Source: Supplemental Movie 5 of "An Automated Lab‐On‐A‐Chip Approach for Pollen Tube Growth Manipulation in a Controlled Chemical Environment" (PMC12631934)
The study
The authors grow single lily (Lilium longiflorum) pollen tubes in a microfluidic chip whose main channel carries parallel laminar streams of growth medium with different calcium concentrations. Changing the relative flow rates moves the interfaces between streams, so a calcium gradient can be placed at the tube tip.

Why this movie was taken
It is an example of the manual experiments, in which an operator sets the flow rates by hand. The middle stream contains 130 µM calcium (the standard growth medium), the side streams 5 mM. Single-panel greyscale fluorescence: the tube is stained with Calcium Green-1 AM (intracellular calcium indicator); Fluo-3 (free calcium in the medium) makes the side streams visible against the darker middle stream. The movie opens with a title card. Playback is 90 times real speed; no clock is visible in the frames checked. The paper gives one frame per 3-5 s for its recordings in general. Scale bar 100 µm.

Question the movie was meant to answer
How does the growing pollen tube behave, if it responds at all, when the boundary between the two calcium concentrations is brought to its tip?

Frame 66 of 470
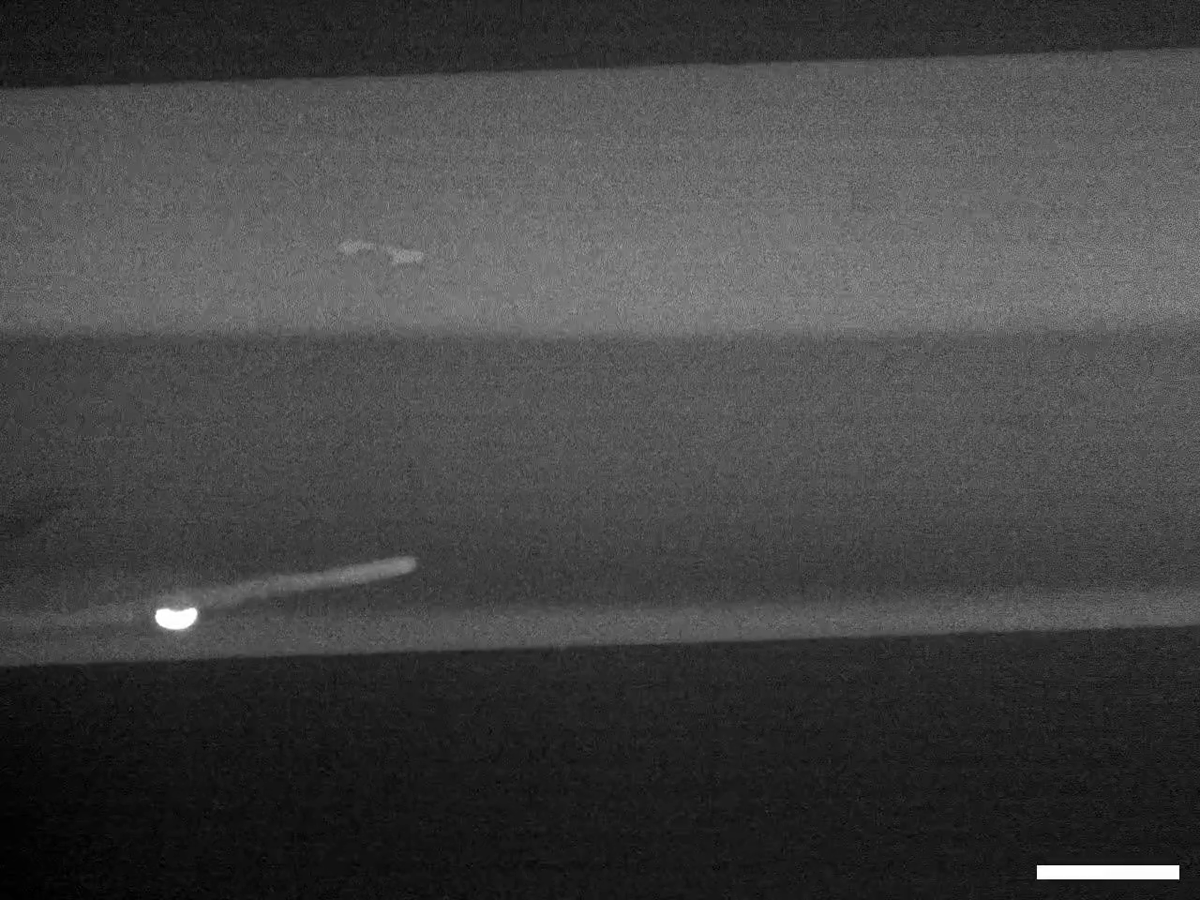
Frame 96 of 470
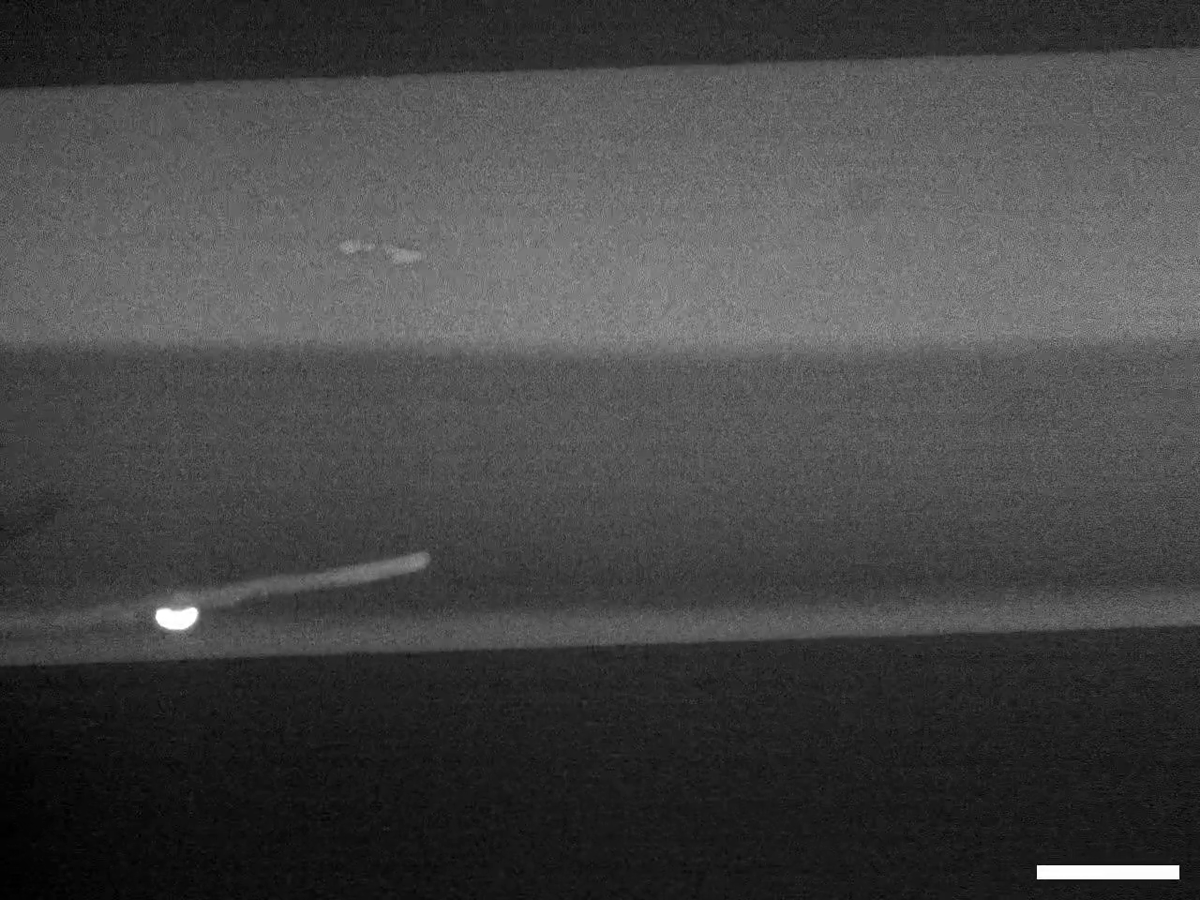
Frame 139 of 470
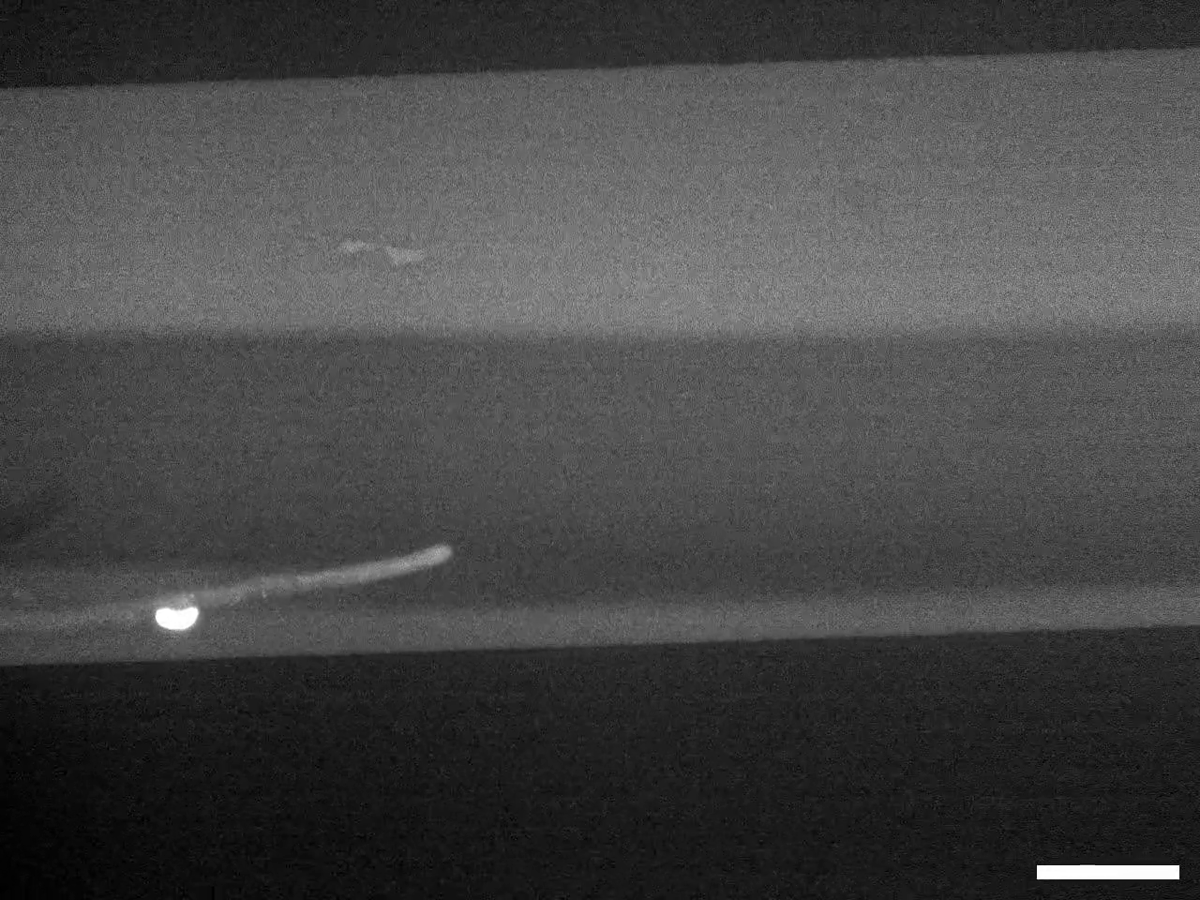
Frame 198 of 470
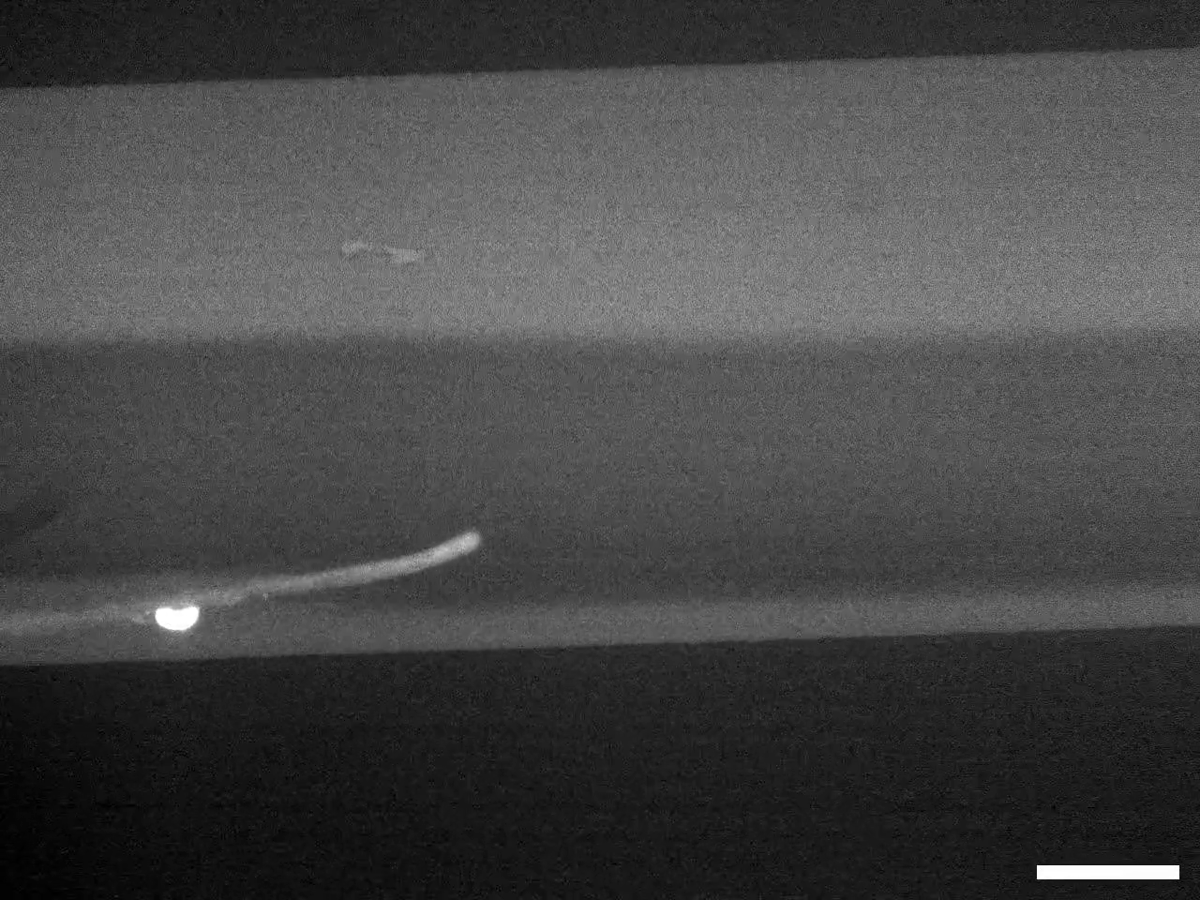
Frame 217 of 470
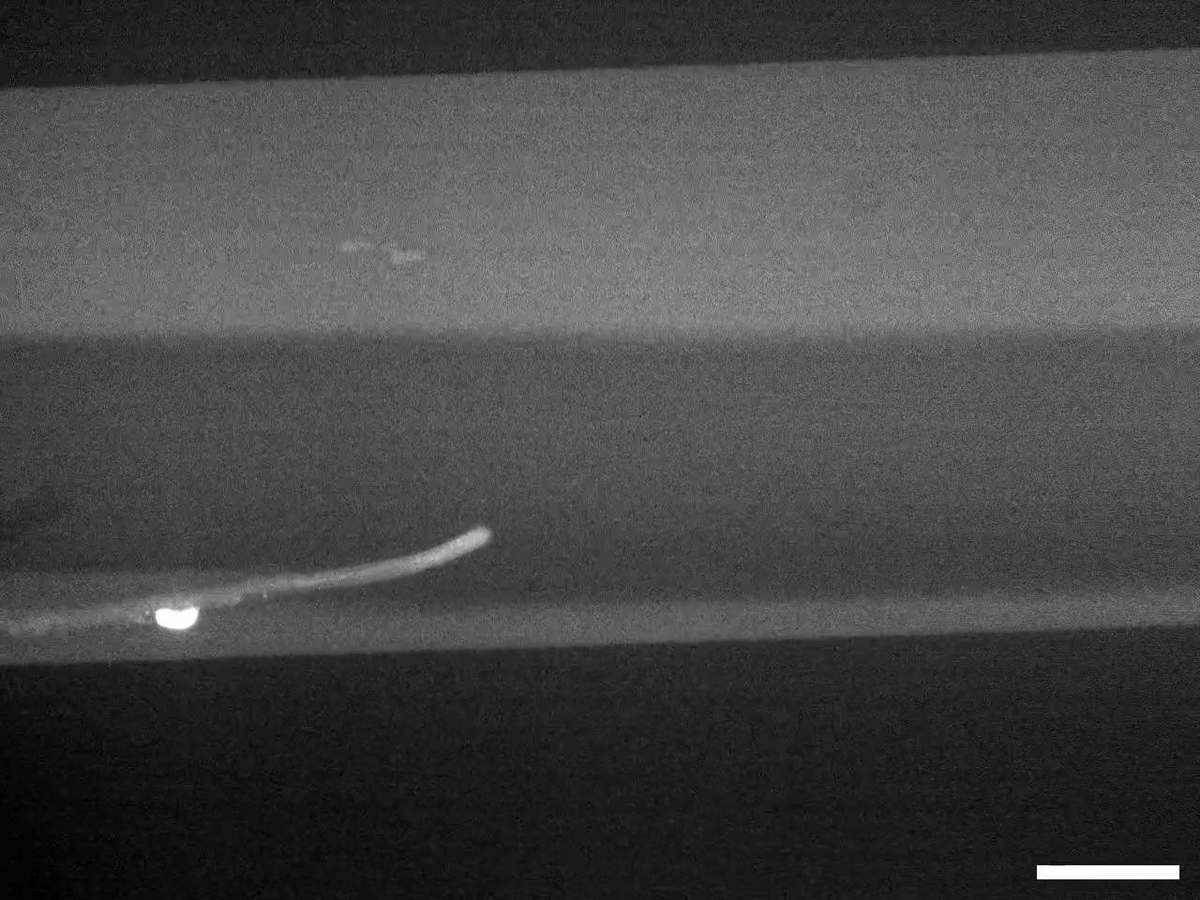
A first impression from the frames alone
The tube turns for many minutes after one brief one-sided high-calcium contact, with no visible boundary at the dome while it turns. Seen: the nearer Fluo-3-marked stream swells onto one flank of the dome at about frames 67-74 and withdraws. The tube keeps its heading at first, curves away by about frames 139-198, and steepens to about 55-60 degrees from the channel axis by frame 389, with both visible edges tens of micrometres away. Established: growth direction follows where the dome secretes and yields. Inference: a short cue may leave a self-sustaining shift of polarity, or the cell may sense a shallow calcium tail, or it may wander without any cue. One tube without a control cannot separate these.

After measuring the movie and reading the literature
Pollen tube turns long after brief calcium contact
In one lily pollen tube, a half-minute touch of calcium-rich medium on one side was followed by a slow turn away, a pause, and then a larger bend made while that medium was far off and the opposite calcium-rich stream had just been moved closer.

The decisive test, a sham or timed pulse on many tubes, does not exist in this data, so no cause is established. What follows describes one tube and one contact.

A growing pollen tube steers by moving the patch of its dome where new wall is added. The claim was that one brief touch of calcium-rich medium on one flank set off a turn lasting many minutes. The touch is real: Fluo-3 signal on the lower flank rises at frame 67 and is largely gone by frame 77, about 30 s, while the upper flank barely changes. Afterwards no stream edge comes within about 30 µm of the tip, and heading goes from about 11 to 63 degrees.

It is not one smooth response. Heading climbs slowly to 26 degrees by frame 201, stalls until about frame 248, swings 20 degrees in 47 frames, pauses, climbs again, and reverses by about 9 degrees after frame 400. Before the large swing, at frames 217-222, the opposite high-calcium stream stepped about 30 µm closer; the tube then bent toward it, the reverse of avoidance. Grain and shank slid toward the lower wall from about frame 250 while debris on the chip stayed still. Wall already laid down tilted only 4-5 degrees, so most of the swing is growth.

The first bout fits a response to the touch: the paper's heading plot, aligned with mine, is flat before it and leaves baseline at about that time, and 14 of 14 control tubes did not turn when flows shifted. But the lower edge lingered 31-45 µm away, so a weak gradient remains possible, although the simulation gives none beyond 30 µm. The second bout is too late and far to credit to the touch; mechanical loading or wandering are equally fair.

Elsewhere, 1 of 4 movies agrees: in Movie 7 heading goes from 17 to about 47 degrees as the lower edge recedes from about 37 to over 100 µm, though the upper edge was approaching there too. Movie 4 speaks against general persistence: the tube had turned away and then came back from 23 to 9 degrees, starting before the opposite stream flooded it. Movies 3 and 6 give no clean test.

The paper plots this curve, plateau included, as one turning event, and reports turning at large distance. What is left is modest: in 1 of 1 tube, roughly 36 of 52 degrees of an example 'calcium' turn were made with neither visible edge nearer than about 60 µm. A lasting memory of the touch is possible, not shown.

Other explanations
1. Shallow calcium tail from the lower stream, about 0.35 for bout one. For: edge at 31-45 µm for minutes; calcium should spread further than dye (established knowledge). Against: simulated left-right difference is zero beyond +/-30 µm even at 20 mM; the edge was already at 34 µm before contact with flat heading. Unlikely for bout two.
2. Mechanical cause of bout two (stream step, shank slide, floor or ceiling contact), about 0.35. For: step at 217, bend from about 235-250, slide from about 250. Against: old wall tilts only 4-5 deg; slide starts with the bend, not the step; 14 of 14 controls unmoved by flow changes.
3. Intrinsic wandering, about 0.3 for bout two, 0.2 for bout one. For: bouts, reversal, single tube. Against: flat control traces, but shown for only 7-10 min.
4. One persistent polarity shift for the whole turn, 0.08. Against: plateau, Movie 4.
5. Attraction to the upper stream, about 0.05. Against: the paper's avoidance statistics; the edge was about 85-110 µm away in the fast bout.
6. Drift, splice or display artefact, below 0.03: debris fixed, no cut.

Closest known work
Nearest: PMC12631934 (source, opened). Same tube and heading curve; turning at large edge distance already noted. Left as new: the contact lasted about 30 s, the turn came in separate bouts, and the larger part was made far from both edges, toward a stream just moved closer.
PMC5698331 (opened, passages): Arabidopsis ROP1 shifts toward a LURE1 source before reorientation. Same: polarity shift precedes bending. Differs: attractant, lasting source, no withdrawn pulse in the passages read.
PMC7569787 (opened, passages; review): guidance cues shift ROP/PRK6 first; no brief calcium pulse there.
PMC9037660, PMC4726441, PMC5158026, PMC6404937: titles and openings only; chips for pollen tube stimuli or guidance, results not read.
Older work on redirecting tubes by asymmetric internal calcium is recalled only; my searches did not find it.

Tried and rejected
First tracker gave no output or locked onto the bright grain; replaced by a local tracker. Splice check: no jump except the title card and the frame 217-222 flow step. Passive rotation of the whole tube: only 4-5 deg of old-wall tilt. Tip-velocity direction as a faster readout: too noisy to date either bout exactly. Movie 3 automatic track failed after about frame 111, not used. Movie 7 tracking crashed once, repeated; its lower-edge values after about frame 380 jump to another edge and were ignored. Movie 6 judged by eye only. Fig S13f digitised by eye. Specks on the shank at frames 70-80 not pursued.

